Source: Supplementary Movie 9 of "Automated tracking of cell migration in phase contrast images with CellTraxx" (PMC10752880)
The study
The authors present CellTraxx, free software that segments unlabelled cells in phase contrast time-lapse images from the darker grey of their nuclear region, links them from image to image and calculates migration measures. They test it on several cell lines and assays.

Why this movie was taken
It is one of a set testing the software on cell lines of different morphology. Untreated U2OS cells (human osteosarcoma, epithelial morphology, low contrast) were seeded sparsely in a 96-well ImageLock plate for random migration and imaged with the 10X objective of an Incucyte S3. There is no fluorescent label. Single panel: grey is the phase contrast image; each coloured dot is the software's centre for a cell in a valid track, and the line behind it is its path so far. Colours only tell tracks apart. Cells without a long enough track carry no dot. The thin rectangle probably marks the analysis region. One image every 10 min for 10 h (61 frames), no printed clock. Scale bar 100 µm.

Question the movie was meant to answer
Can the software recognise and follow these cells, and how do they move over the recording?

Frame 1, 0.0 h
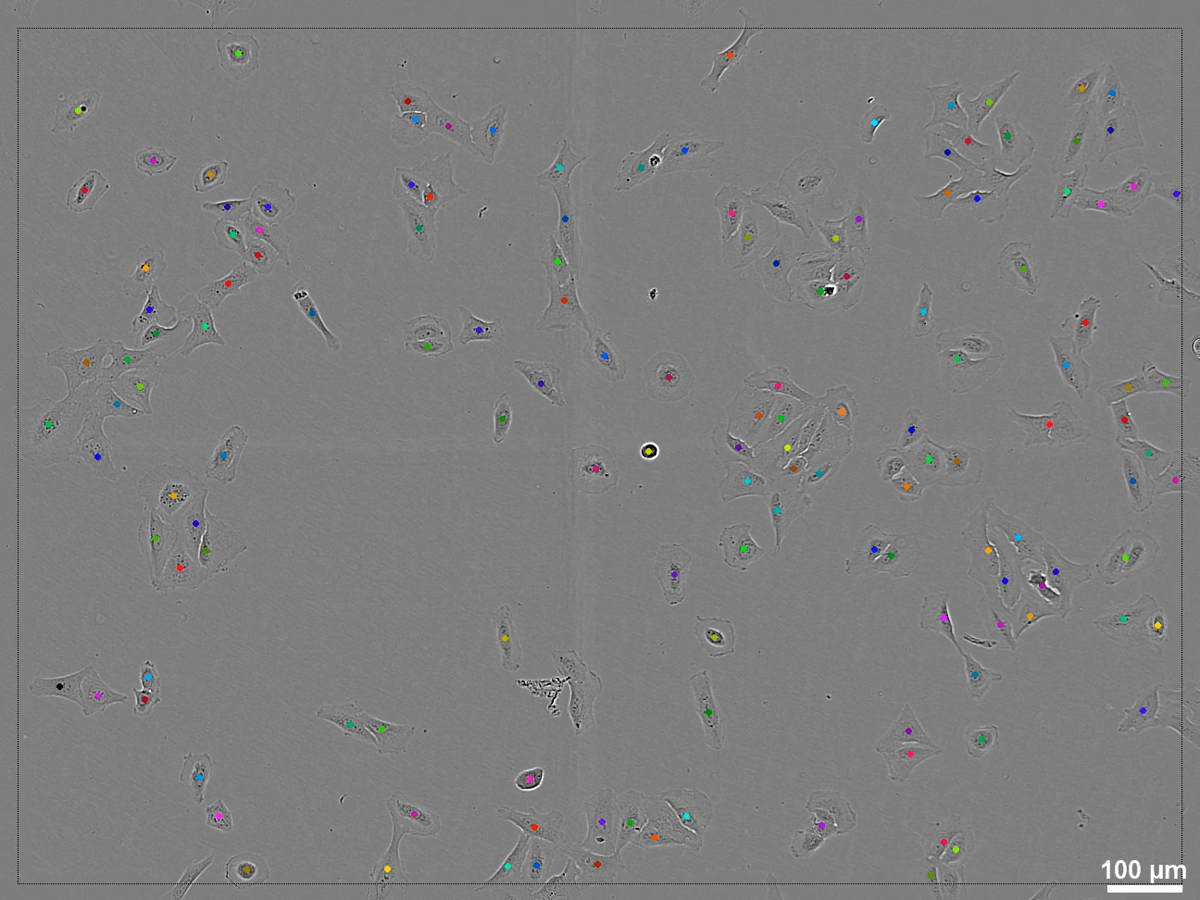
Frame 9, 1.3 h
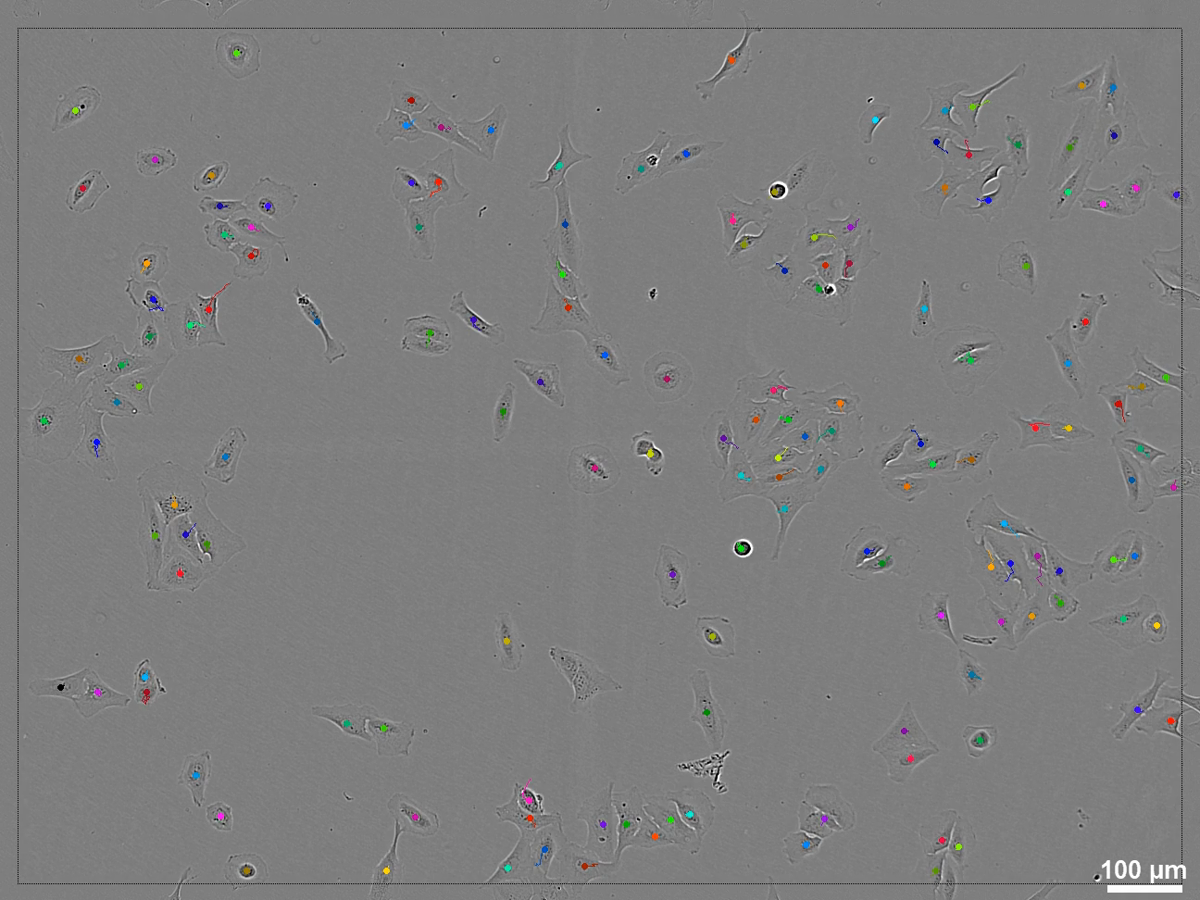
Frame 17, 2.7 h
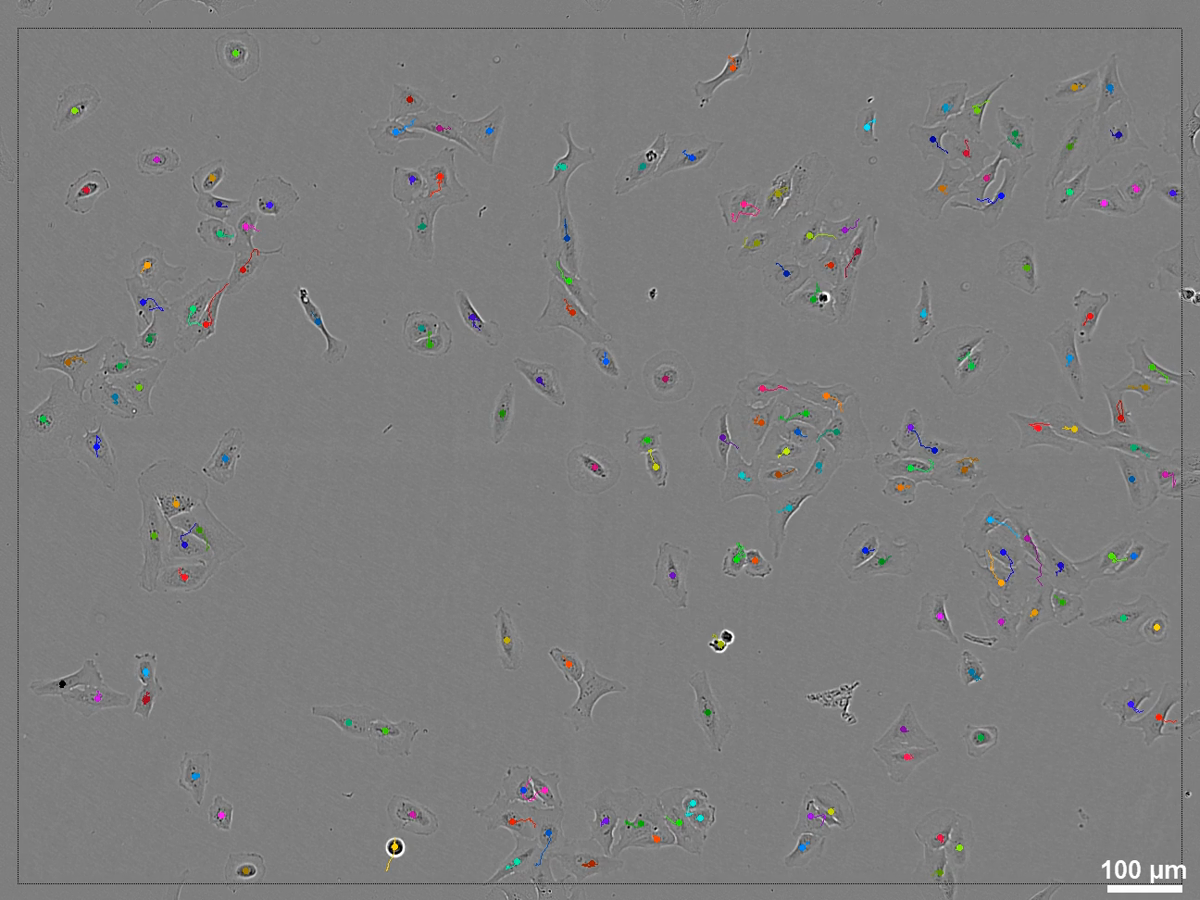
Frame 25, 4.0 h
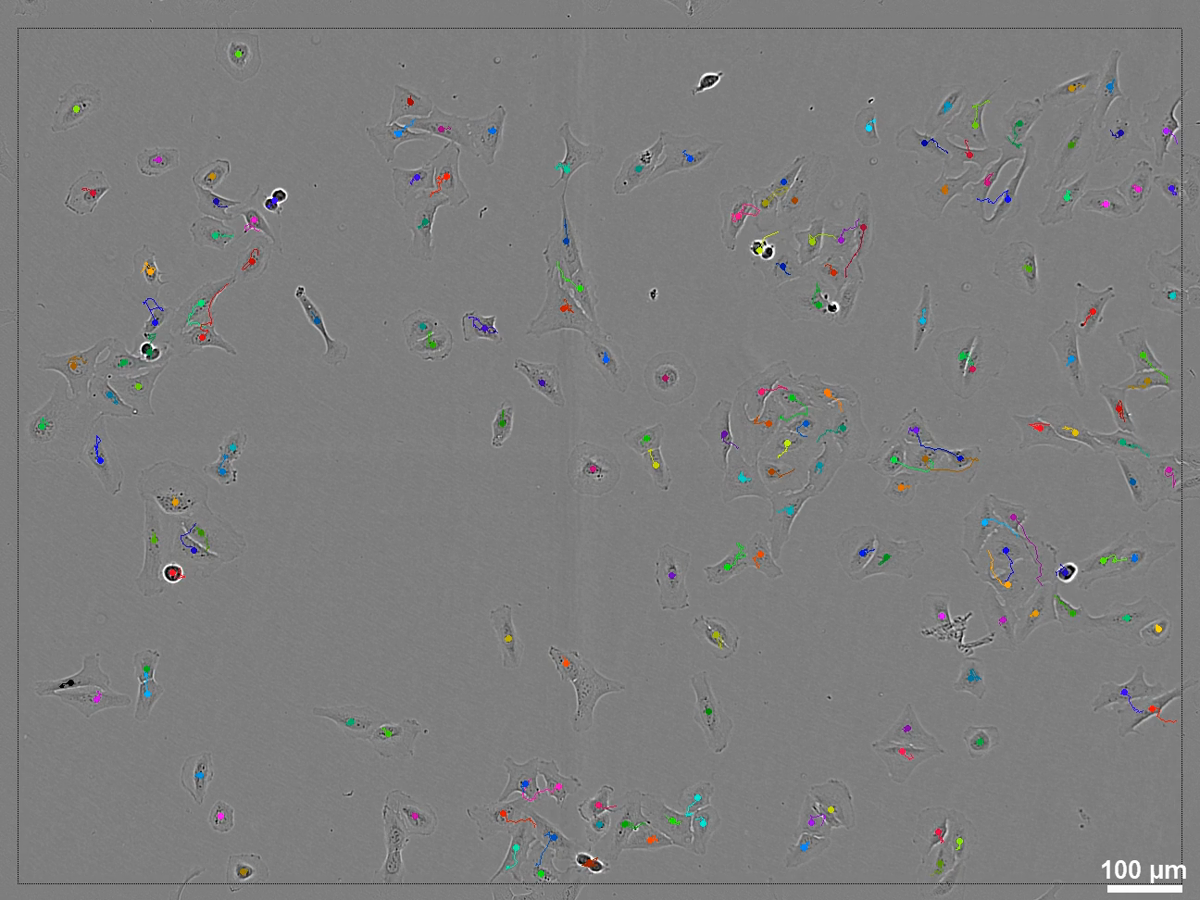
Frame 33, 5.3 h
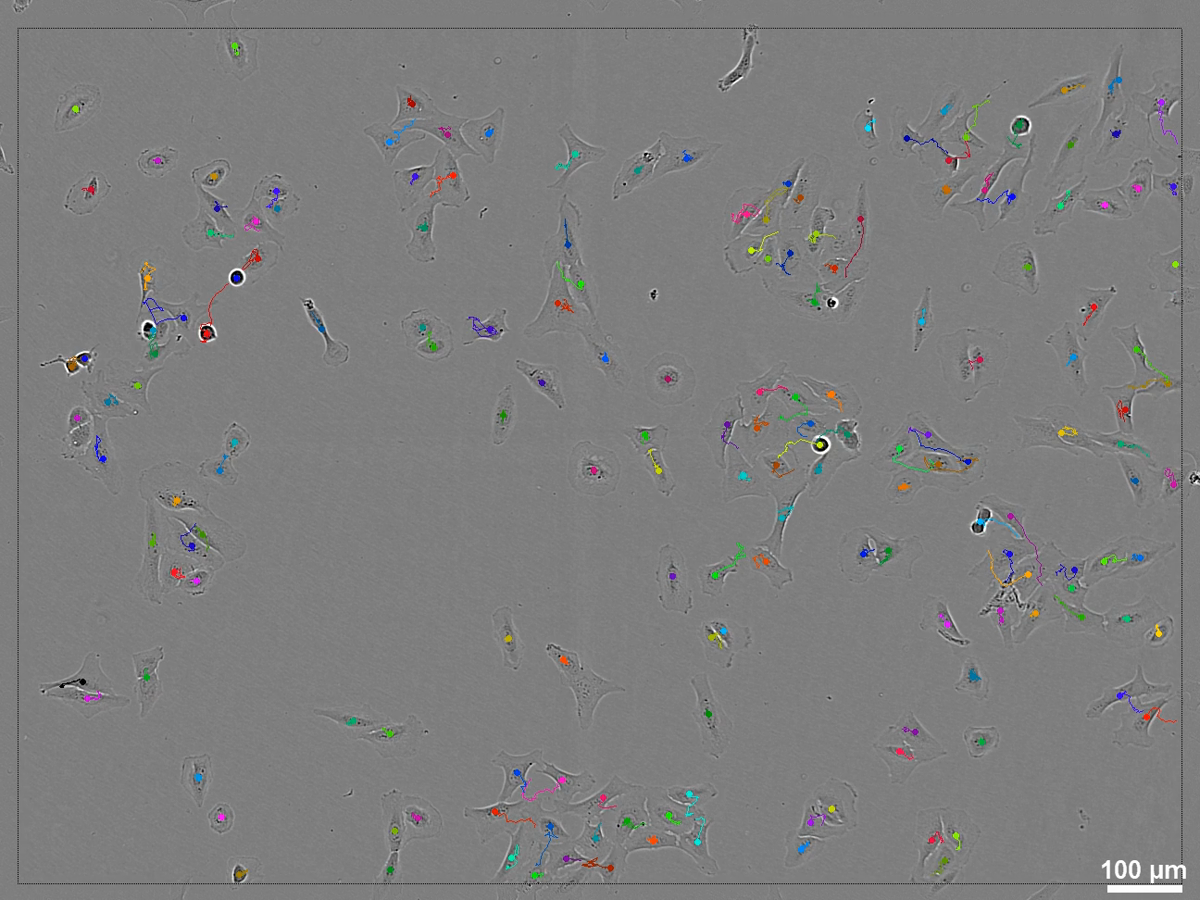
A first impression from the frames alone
Members of one island circulate in a common sense, like a small vortex. The tracks are ordered rather than random sliding: a cell on the right side moves up and then left over the top, and by 8.0 h has begun descending the left side; a cell at the top moves left; a cell at the left moves down and then right along the bottom. Together these give counter-clockwise circulation, clearest in the first 5 h. The notes describe neighbours sliding past one another and early group-associated motion, but not a rotational pattern. Circulation in a small cohesive group could arise from contact-coupled polarity, and would explain long paths with little island displacement.

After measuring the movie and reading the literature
Four of eight cells turn together, weakly
In one small group of human bone-cancer cells, four of the eight cells circle their common middle in the same sense for about five hours while the other four do not, so the group as a whole is not a vortex, and one such group among the eleven examined could still be coincidence.

What speaks against the finding comes first. As a group of eight, these U2OS cells do not rotate beyond chance: mean tangential travel is 16 µm per cell, p = 0.18, and p = 0.20 with a free centre, in a test that finds a simulated full vortex in 85% of runs. Outward spreading exceeds rotation. There is no second U2OS random-migration movie, so repetition in another well cannot be tested, and nothing in an unlabelled movie tests contact-coupled polarity.

What remains is narrower. Four of the eight cells, orange, cyan, central blue and magenta, do turn in a common counter-clockwise sense about their shared centre. Their best-four value is 47-52 µm per cell over about 4-5 h; giving randomised tracks the same freedom to choose a subset leaves p = 0.02-0.03, and 0.01-0.04 across subset sizes. It is the largest of 11 early U2OS islands, the next being 28 µm, but correcting for eleven islands lifts p to about 0.25. It depends on its members: without orange p = 0.42, without magenta 0.10, although the best three without magenta still give 0.03.

The arcs are real motion. Bodies follow dots up to about frame 30 and drift is under one pixel. The core of the pattern is a pair: orange and central blue swap places, turning 155 degrees by frame 25, before orange's doubtful last leg. Magenta and green look like sisters just out of mitosis at frame 1 and part in opposite directions, so magenta's long arc may partly be sister separation; this is inferred, since the division precedes the movie. The cell later descending the left side is a newborn daughter of cyan.

Elsewhere, island circulation is nominal in 3 of 10 PC-3 windows of Movie 15, and in none of the windows tested in PC-3 Movie 10, HeLa, HT1080 or RPE1. A PC-3 pair circles plainly in Movie 10 and is plotted in Fig. 4e. The paper's Fig. 4d shows another U2OS group, and Fig. 6 and the supplementary figures add nothing on this one.

Rotating pairs and groups of four with position swaps are described in MDA-MB-231 (PMC8491951) and rotating free colonies in T84 (PMC9943890). New here is at most one U2OS instance. The test that would settle it is hand-corrected tracking in replicate U2OS wells, with groups chosen before their motion is seen.

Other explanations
A. Coincidence of independent persistent paths plus one neighbour swap (about 48%). For: all-cell p = 0.18-0.20, about 0.25 after island correction. Against: subset-corrected p = 0.01-0.04 and the largest effect of 11 islands.
B. Sister separation after mitosis explains the longest arc (contributing factor, not exclusive). For; without magenta best four p = 0.10. Against: best three of the rest still p = 0.03; orange, cyan and central blue moved before any division of their own in the movie.
C. Full cohesive vortex (about 2%). Against: four of eight do not join, and the test had power for it.
D. Tracking swaps (about 4% for frames 1-30). Bodies follow dots; true only for orange after frame 31.
E. Drift or debris (about 1%). Drift under 1 px; the branched debris reaches the group about frame 27, after most of the arc motion.

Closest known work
PMC8491951 (opened), nearest: MDA-MB-231 pairs and groups of four on flat substrate rotate, with position swaps; 57 doublets. Same: unconfined small-group turning and pair swapping. Differs: many turns there, about half a turn here; another cell line; here the turning cells sit among non-turning ones. PMC9943890 (opened): free T84 colonies rotate like discs, either sense. Differs: whole colony turns and radial motion is low. PMC4686989 (opened): model of confined coherent rotation and effects of division. Left as new: only the occurrence in one U2OS group. A U2OS rotation search gave nothing relevant (titles and abstracts only).

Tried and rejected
Whole-group vortex rejected. My first draft called all turning within chance; the selection-corrected subset test went against that, so the claim is now partial core turning. Identity swaps, drift and debris rejected for frames 1-30. Sign bias: 15 of 21 U2OS island-windows positive, 9 of 11 early best-four values positive; windows overlap in cells, neither was a planned test, and other movies are mixed (HT1080 6 of 10, RPE1 5 of 12), so not claimed. The automatic pair screen did not return the visible circling PC-3 pair among its top hits, so its counts are lower bounds.

